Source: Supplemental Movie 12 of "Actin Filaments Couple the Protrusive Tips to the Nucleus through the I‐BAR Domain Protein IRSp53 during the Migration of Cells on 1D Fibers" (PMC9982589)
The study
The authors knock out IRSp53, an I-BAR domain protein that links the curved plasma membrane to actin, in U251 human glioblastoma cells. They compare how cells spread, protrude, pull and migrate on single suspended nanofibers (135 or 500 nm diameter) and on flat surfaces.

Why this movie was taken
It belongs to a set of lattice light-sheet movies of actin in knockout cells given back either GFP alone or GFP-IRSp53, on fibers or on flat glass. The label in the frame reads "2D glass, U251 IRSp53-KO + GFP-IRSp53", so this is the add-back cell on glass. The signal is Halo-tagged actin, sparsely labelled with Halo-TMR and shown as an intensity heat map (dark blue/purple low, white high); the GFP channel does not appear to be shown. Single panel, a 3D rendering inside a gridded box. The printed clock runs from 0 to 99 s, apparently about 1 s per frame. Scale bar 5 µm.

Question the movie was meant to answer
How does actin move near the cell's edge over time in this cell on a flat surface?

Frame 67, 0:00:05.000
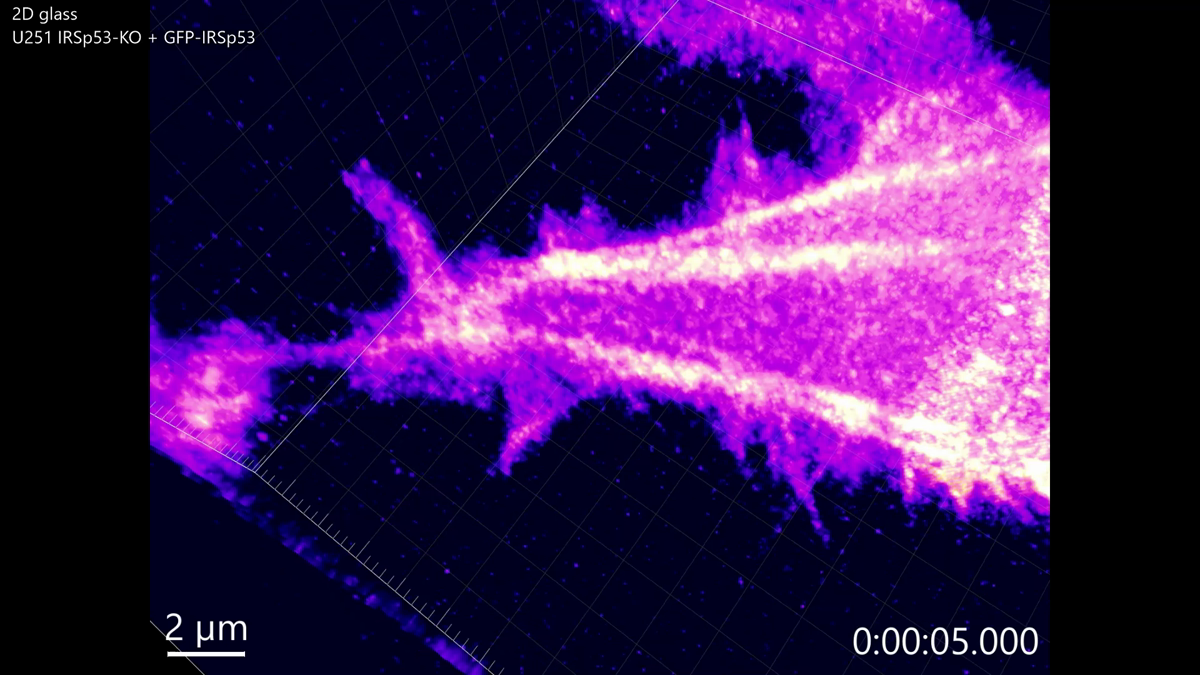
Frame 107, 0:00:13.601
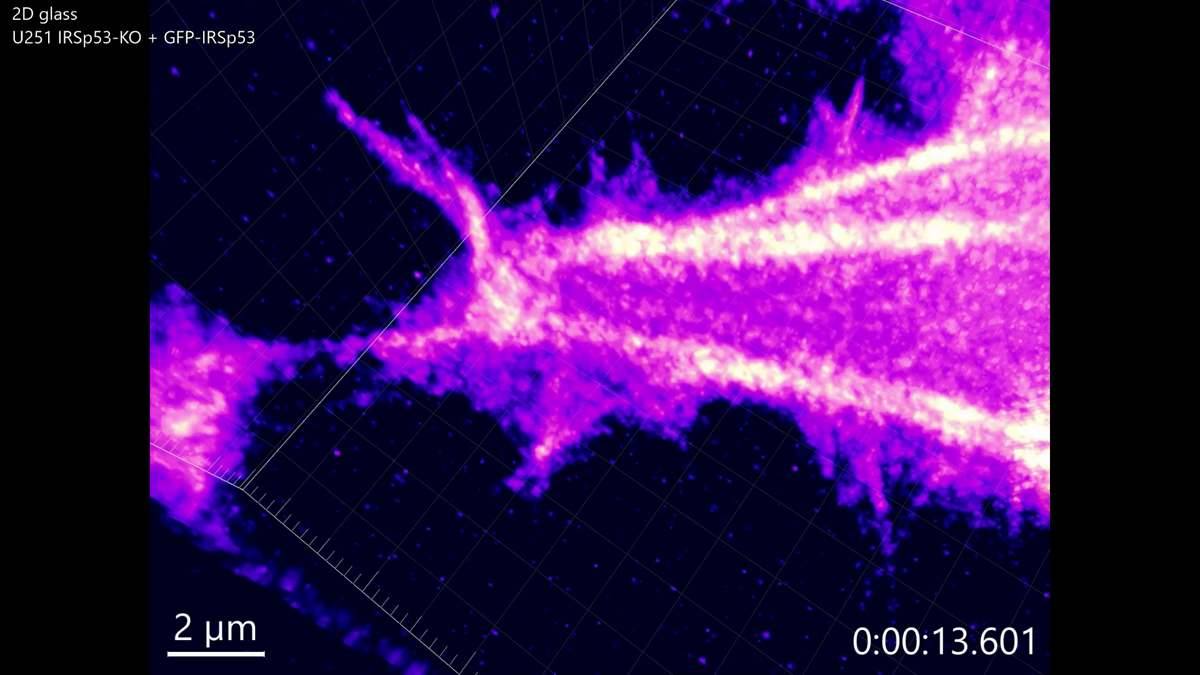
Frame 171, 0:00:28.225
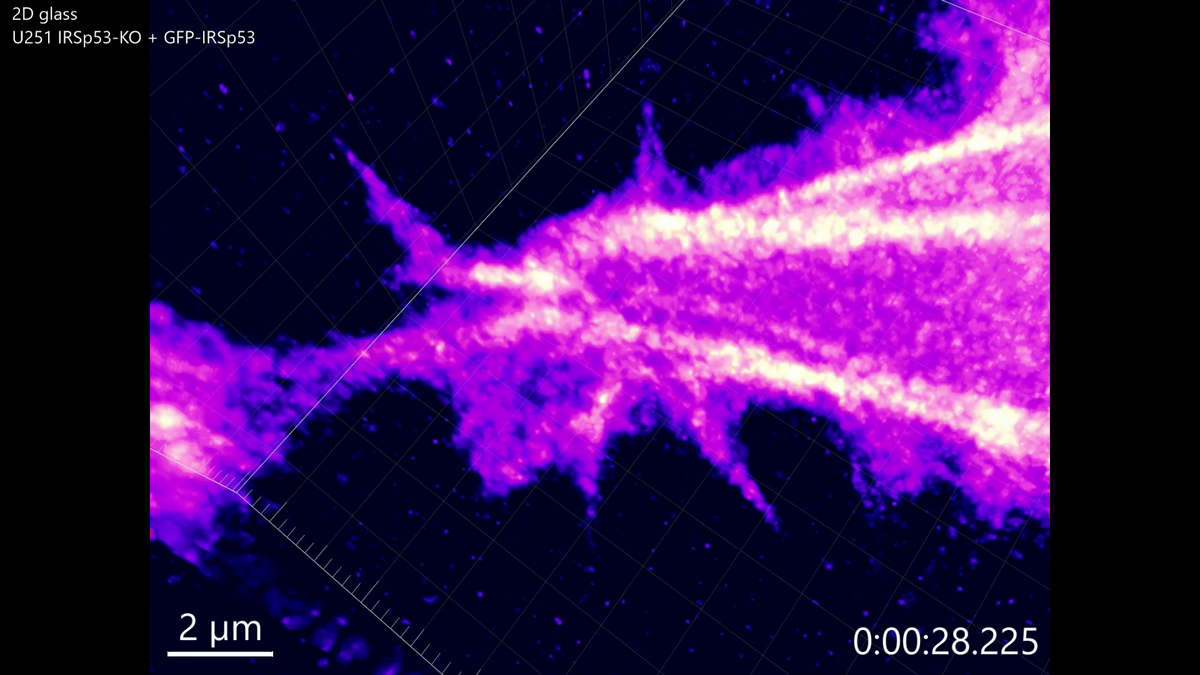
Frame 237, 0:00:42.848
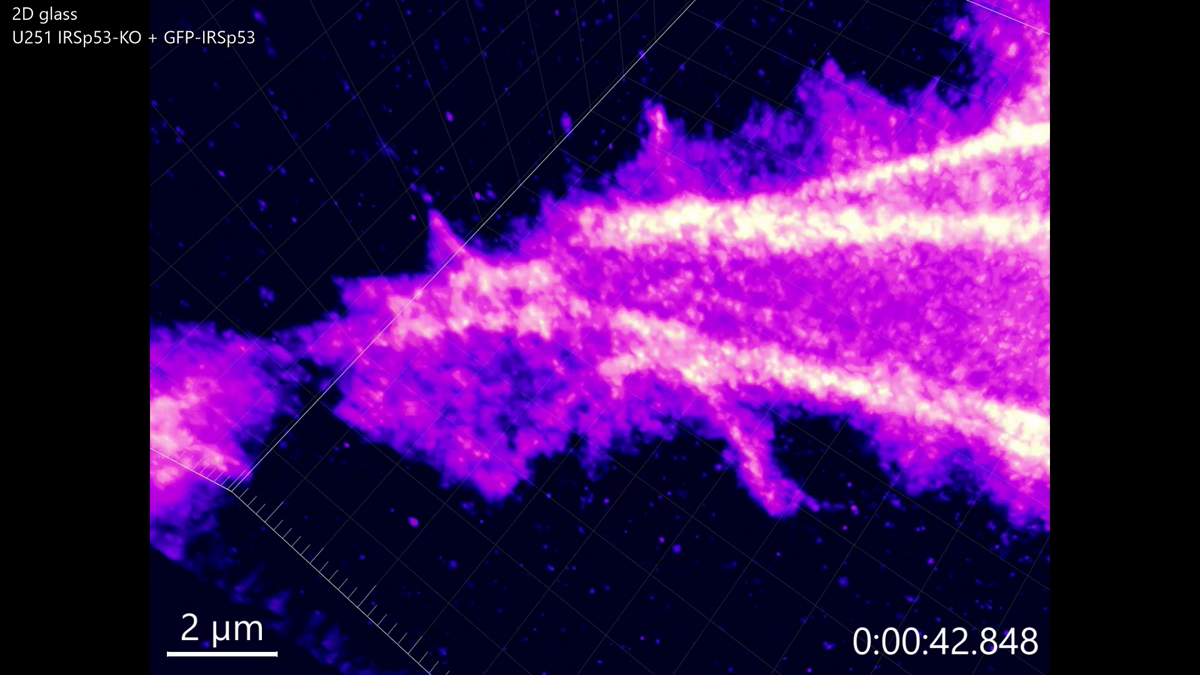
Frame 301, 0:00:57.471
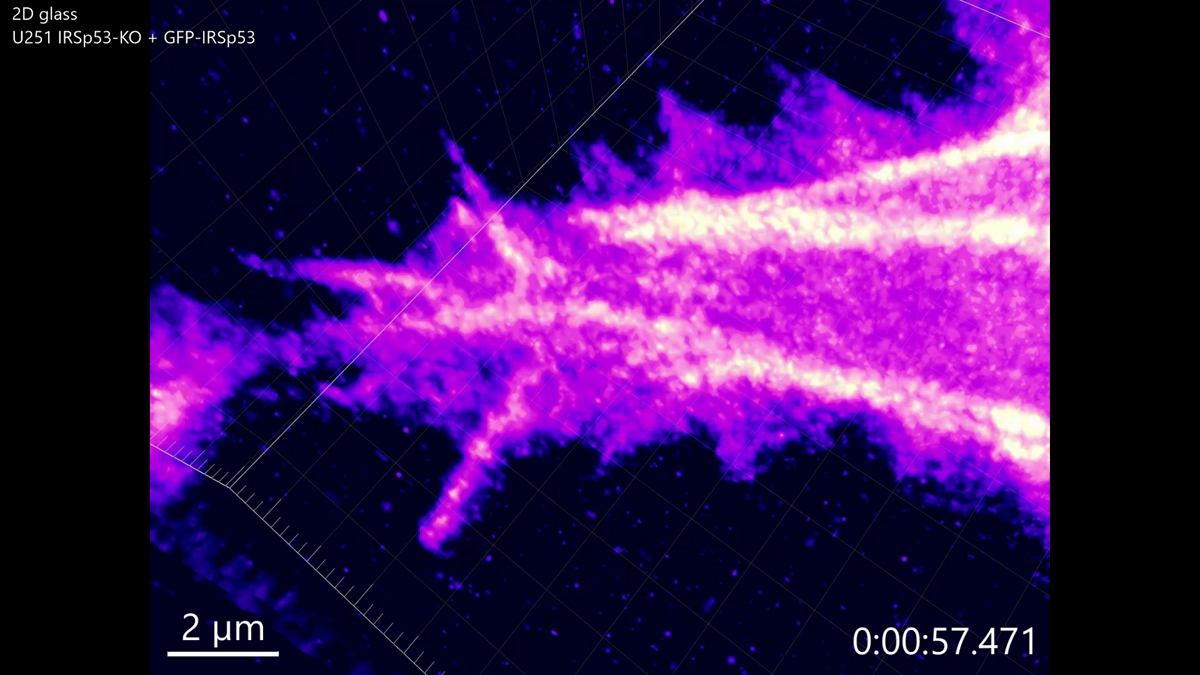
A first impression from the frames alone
A protrusion bundle folds into the neck, loosens into a granular patch, then re-forms as strands. Seen: the bright finger root crosses the neck (13-21 s), swings to lie along the arm as a compact bright strand (25-30 s), and becomes a broad granular patch while the sheet spreads (34-44 s). The patch then resolves into strands, one continuing a stress fiber and another entering the regrowing finger (47-53 s). Known: in other cells, filopodial bundles can be folded into lamellar networks and contractile bundles. Inference: the same local actin may be reused in sequence as finger bundle, network and stress-fiber extension within about 40 s. Continuity of material is not shown.

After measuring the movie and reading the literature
A cell finger kinks and folds inward
In one cell, the base of one actin-filled finger kinks and lies down along the cell's narrow arm within about six seconds and then loosens into a broad band, but whether its actin is reused in the strands seen there later is untested, and one of those strands appears to have been there before.

What could not be tested comes first. The movie is one actin channel, projected and colour-mapped. It has no marked actin, no myosin and no usable depth at the time of the event, so the idea that the same actin is reused cannot be tested here. The event is one finger of three long ones in one cell.

The fold itself is real. Working with distinct volumes 1.125 s apart, the main direction at the finger root turns from 83 to 9 degrees between 21.5 and 27.1 s, while a stress-fibre control box stays within 1-6 degrees and the camera turns about 2 degrees over the whole interval. Coherence alone would not prove it: the sheet box reaches similar values by chance. The volumes themselves do: the finger shaft kinks at the arm edge and its inner part drops until it lies along the arm, while the earlier root fades in place. It is an infolding of the shaft, not a swinging rod.

The strand then broadens. Its peak falls from about 700 to 566-633 at 37-43 s, with partial recovery to 646 at 45 s, and the neck's mean signal dips and then rises. The measured width is inflated by the neighbouring bundle. The graininess is the same throughout, and the apparent patch direction is what the measuring box would give by itself, so I make no claim from either.

The last step does not hold as described. A lower strand on the same path is visible at 18-28 s, shows a gap at 36-45 s and is seen again from about 46 s. The numbers agree but the change is small, and values at 14-17 s were as low as in the gap. The upper strand is the root of a stub that persisted and regrew. Neither needs folded finger actin as its source.

My reading is a shortening filopodium that kinks and settles into the arm, then loosens while the sheet spreads. Retrograde flow is a plausible cause, and the inward speed, about 0.2 um/s by eye, lies within the paper's range but below its median. Overlap at different heights remains possible.

The full sequence appears in none of five other movies. One 500 nm add-back movie may show a finger swinging onto the arm, unmeasured. The GFP-only movies have no comparable finger in the frames sampled, so nothing can be said about IRSp53.

The paper plots flow speeds only. The nearest paper I opened reports filopodia becoming actin arcs in melanoma cells over minutes; bundle buckling and re-embedding and filopodial buckling are also known. What is left is one fast, well-resolved case of a known kind.

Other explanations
1. Serial reuse of the same actin as bundle, network and stress-fibre extension (first reader). For: same place, right order, neck signal roughly kept. Against: lower strand seen before the fold; neck mean dips to 448 then rises to 525-533 as the sheet spreads, so new assembly explains it equally; no mark. About 7%.
2. Overlap in projection (shaft settles over or under the arm at another height, and the patch is a superposition). For: one tilted view, no usable parallax at 20-55 s. Against: shaft stays connected through the kink. Not excluded; about 20%.
3. Camera, saturation or repeated-frame artefact: 2-deg turn, at most 1.6% saturation, repeats removed. Under 5%.
4. Twist-driven buckling (PMC8960877) may be the cause of the kink; a version of the best explanation, not separable here.

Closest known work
Nearest opened: PMC2910478, B16F1 melanoma: lateral filopodia gather myosin II, move sideways, merge and become actin arcs over minutes; it states agreement with Nemethova et al. 2008 (not opened). Same: finger bundles enter the cell and lie as interior bundles. What is left as new here: only a faster (about 6 s) kink-and-fold of one finger in a glioma cell, followed by broadening.
PMC7296148 (passages): actin bundles buckle, break, fuse and re-embed in fibroblast lamellipodia. Same: kinking and re-embedding; differs: no long finger folding into a narrow arm.
PMC8960877 (passages): filopodia sweep, bend and buckle through twist. Same: kink; differs: no incorporation followed.
PMC8394122, PMC4714978 (search openings only): microspikes to stress fibres; arcs as stress-fibre precursors.

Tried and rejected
Camera rotation or zoom: too small. Saturation: negligible. Granularity as a change of state: unchanged. Patch axis by moments: withdrawn, the box shape alone gives it. Coherence as evidence: sheet box reaches as high. Neck mean as mass balance: projection, display units and new assembly are mixed. Height by parallax in the frozen-clock rotation: pictures only, and for 5 s rather than the event. Second and third long fingers of this cell: retract, the second's root joins the neck, no clear fold; not counted. 135 nm add-back movie: side finger thins and retracts, a spread patch follows, no clear fold.

